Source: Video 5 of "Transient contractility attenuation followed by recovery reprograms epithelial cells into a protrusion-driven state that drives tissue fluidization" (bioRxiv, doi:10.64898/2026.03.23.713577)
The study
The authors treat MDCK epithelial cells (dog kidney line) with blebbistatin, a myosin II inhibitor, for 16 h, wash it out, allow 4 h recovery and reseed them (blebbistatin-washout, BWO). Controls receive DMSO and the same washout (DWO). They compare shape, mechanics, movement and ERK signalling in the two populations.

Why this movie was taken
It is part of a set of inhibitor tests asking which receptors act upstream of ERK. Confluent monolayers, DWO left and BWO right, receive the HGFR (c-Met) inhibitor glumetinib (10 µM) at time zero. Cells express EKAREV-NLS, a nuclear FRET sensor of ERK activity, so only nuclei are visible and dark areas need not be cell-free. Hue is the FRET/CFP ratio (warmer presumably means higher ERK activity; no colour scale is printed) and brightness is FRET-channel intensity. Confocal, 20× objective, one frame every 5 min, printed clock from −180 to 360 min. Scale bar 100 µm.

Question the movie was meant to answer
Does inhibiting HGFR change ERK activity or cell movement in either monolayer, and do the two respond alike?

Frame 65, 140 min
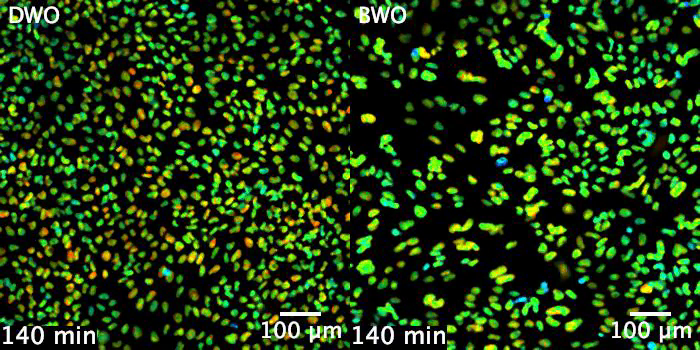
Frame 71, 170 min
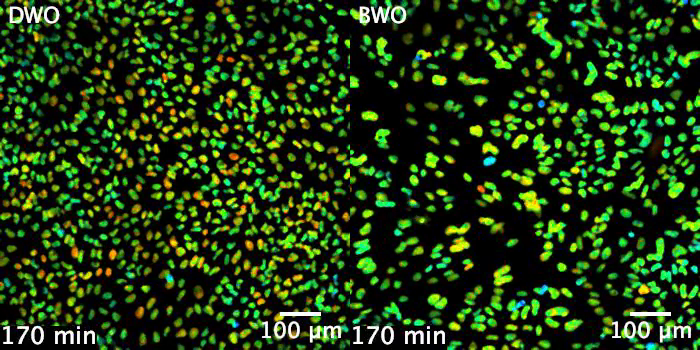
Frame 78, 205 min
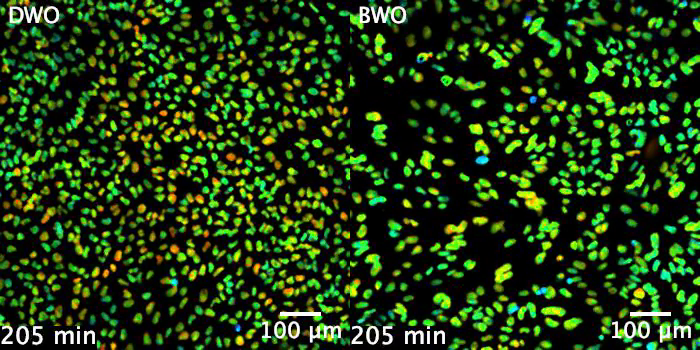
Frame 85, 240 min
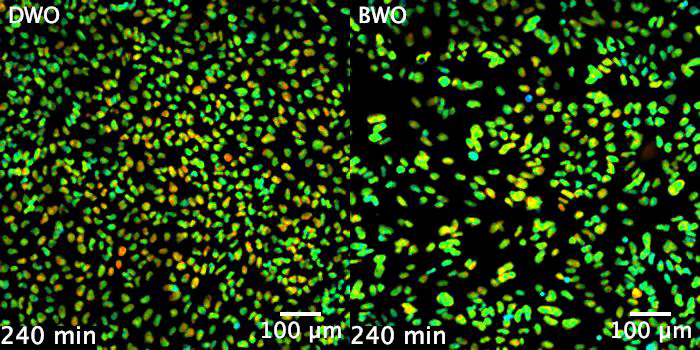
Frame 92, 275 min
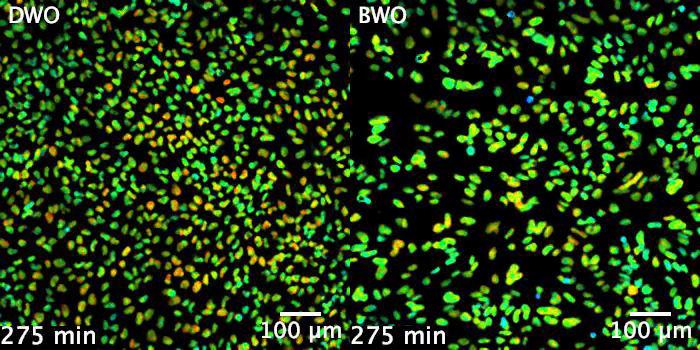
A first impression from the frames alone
Nearly synchronous ERK pulse across many washout cells during HGFR block. Seen: small and lobed nuclei in a patch roughly 250 µm long reach high ratio within one or two frames (210-220 min) and mostly return by 230 min, against a quiet sheet. Known: ERK relay in MDCK cells runs at about 2-4 µm/min (PMC10945702), far slower than the minimum of 25 µm/min needed if this spread. Inference: the patch was activated in parallel by a fast signal such as a calcium wave, ATP or a mechanical event, using a receptor route other than HGFR. A low-ratio body near the patch disappears as the pulse starts, so a cell lysing or detaching is a candidate trigger. The brief duration is unlike the lasting HGFR-dependent drive.

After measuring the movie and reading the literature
Dying-looking nucleus precedes fast, brief ERK flash
Once, in a dog-kidney cell sheet treated with an HGF-receptor blocker, a nucleus abruptly turned to the low-ratio colour and vanished, and within about 10 minutes roughly two dozen nuclei up to some 260 micrometres away, mostly on one side, briefly showed higher ERK signal; that the first event caused the second was not tested.

Untested first: nothing here identifies death, calcium, ATP or a receptor, there is no second glumetinib movie, and the whole case is one event.

The flash is real. In a blind search it is the strongest short warm pulse of this BWO panel (13.3 MAD; DWO panel maximum 6.6), although one small pulse in Video 6 DWO scores as high. About 26 nuclei pass the threshold, a few perhaps by noise, and small and lobed nuclei respond alike with a half-height width near 20 min. Brightness and area stay flat in the responders, so focus and illumination are unlikely, but raw channels are missing.

At the top of the patch a nuclear lobe turned blue at 205 min and was gone at 210 min. The mean of the nearest ring rose at 210 min and of the next at 215 min, and the best-fitting source lies beside the lobe. This suggests an outward signal from a dying or ruptured cell. It is not secure. The order is borderline (p=0.056, n=26), only 2 of 4 tracked nuclei within 65 um were clearly early, and one at 212 um was early too. The response is one-sided: 10 of 14 nuclei at 60-120 um but 1 of 13 at 120-180 um respond at 215 min, and almost none to the left or right beyond 120 um. Of 58 newly detected blue bodies in this panel 57 had no such sequel, and the class as a whole is no better than random sites. Loss of FRET is therefore not sufficient; rupture, or a mechanical tug seen as rearranging sister nuclei, may be what differs.

If the lobe is the source, the signal covered about 250 um in at most 15 min, at least 17 um/min. That excludes a 2-4 um/min relay, a figure cited from mouse skin, and fits a small diffusible molecule, calcium or strain (inference). Similar-shaped sheet-wide pulses follow drug addition in Video 7, so the shape may be a generic response. Glumetinib was present and had lowered the BWO ratio; complete HGFR block was not shown.

Neither of 2 other movies analysed repeats it. Fig. 5 and S5 give maps and averages only; a small bump in Fig. 5I near 190-195 min does not match closely. Fast damage-linked ERK after wounding (PMC7187325) and ERK waves around dying cells (PMC11308913, PMC9499537) are known. What is left as new is one instance in a washout sheet under an HGFR inhibitor. Imaging every 15-30 s with calcium and death markers, ablation, and EGFR, MMP and P2Y inhibitors would decide.

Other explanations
1. Parallel activation without the dying cell as source: not excluded; early distant nuclei (+33 at 212 um) and one-sidedness favour it, ring lead and best-source scan near the lobe oppose it; 0.15. 2. Mechanical strain: sister nuclei beside the lobe rearrange at frames 77-79, and a one-sided streak fits directional pulling; strain was not measured; 0.15. It may also accompany death. 3. Step-by-step EGFR-ligand relay: cited 2-4 um/min is at least fourfold below the strict minimum; 0.03. Ligand shed in parallel after a fast signal stays open. 4. Artefact of focus, illumination or display: brightness and area flat, local, DWO unaffected, raw channels missing; 0.03. 5. Fluid disturbance: Video 7 gives a sheet-wide pulse of similar shape at drug addition (82, 38, 53, 62, 78 deg), but nothing is recorded as added here; a local stream could give a one-sided streak; 0.04. Chance coincidence of the blue body and the pulse (n=1) is part of rival 1.

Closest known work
Nearest: PMC7187325 (review, opened): after wounding, ATP and a calcium wave induce a fast ERK wave by EGF shedding; the first MDCK ERK wave is gone within 10 min. Same: fast, brief ERK after damage; differs: large wounds, no HGFR inhibitor. PMC11308913 (opened): dying MCF10A cells start radial ERK/Akt waves through MMP and EGFR; collective events of unspecified cause also found in MDCK. PMC9499537 (opened): extruding apoptotic colon cells start radial ERK waves. Same putative trigger; other tissues. PMC10945702 (opened): MDCK calcium transients cause PGE2-driven PKA spread at about 100 um/min; similar speed and range but PKA. It cites 2-4 um/min for ERK from PMC4337632 (mouse skin; abstract only), so the first reader's 'in MDCK' is inaccurate. PMC5112504 (abstract only): stretch-released ATP activates ERK in mouse bladder lining. Left as new: one instance in a blebbistatin-washout sheet with an HGFR inhibitor present, next to a single vanishing nucleus.

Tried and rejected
Focus, brightness or area change as cause (none seen). Dependence on nuclear size (rho 0.02). The persistent blue body at (531,99) as source (rho +0.32, p=0.11, wrong direction). A rule that blue bodies trigger pulses: came out negative (1 of 58; group mean not above random). Second case in Video 7 BWO frame 36: rejected, sheet-wide after CK-666. Video 6 DWO frames 73 and 85: a few cells, no death seen. Edge pulse at frame 103 of this panel: a few nuclei at the right border. Speed from a linear fit: not trusted, includes distant noise nuclei. My first-draft minimum of 40 um/min: withdrawn as a bound.

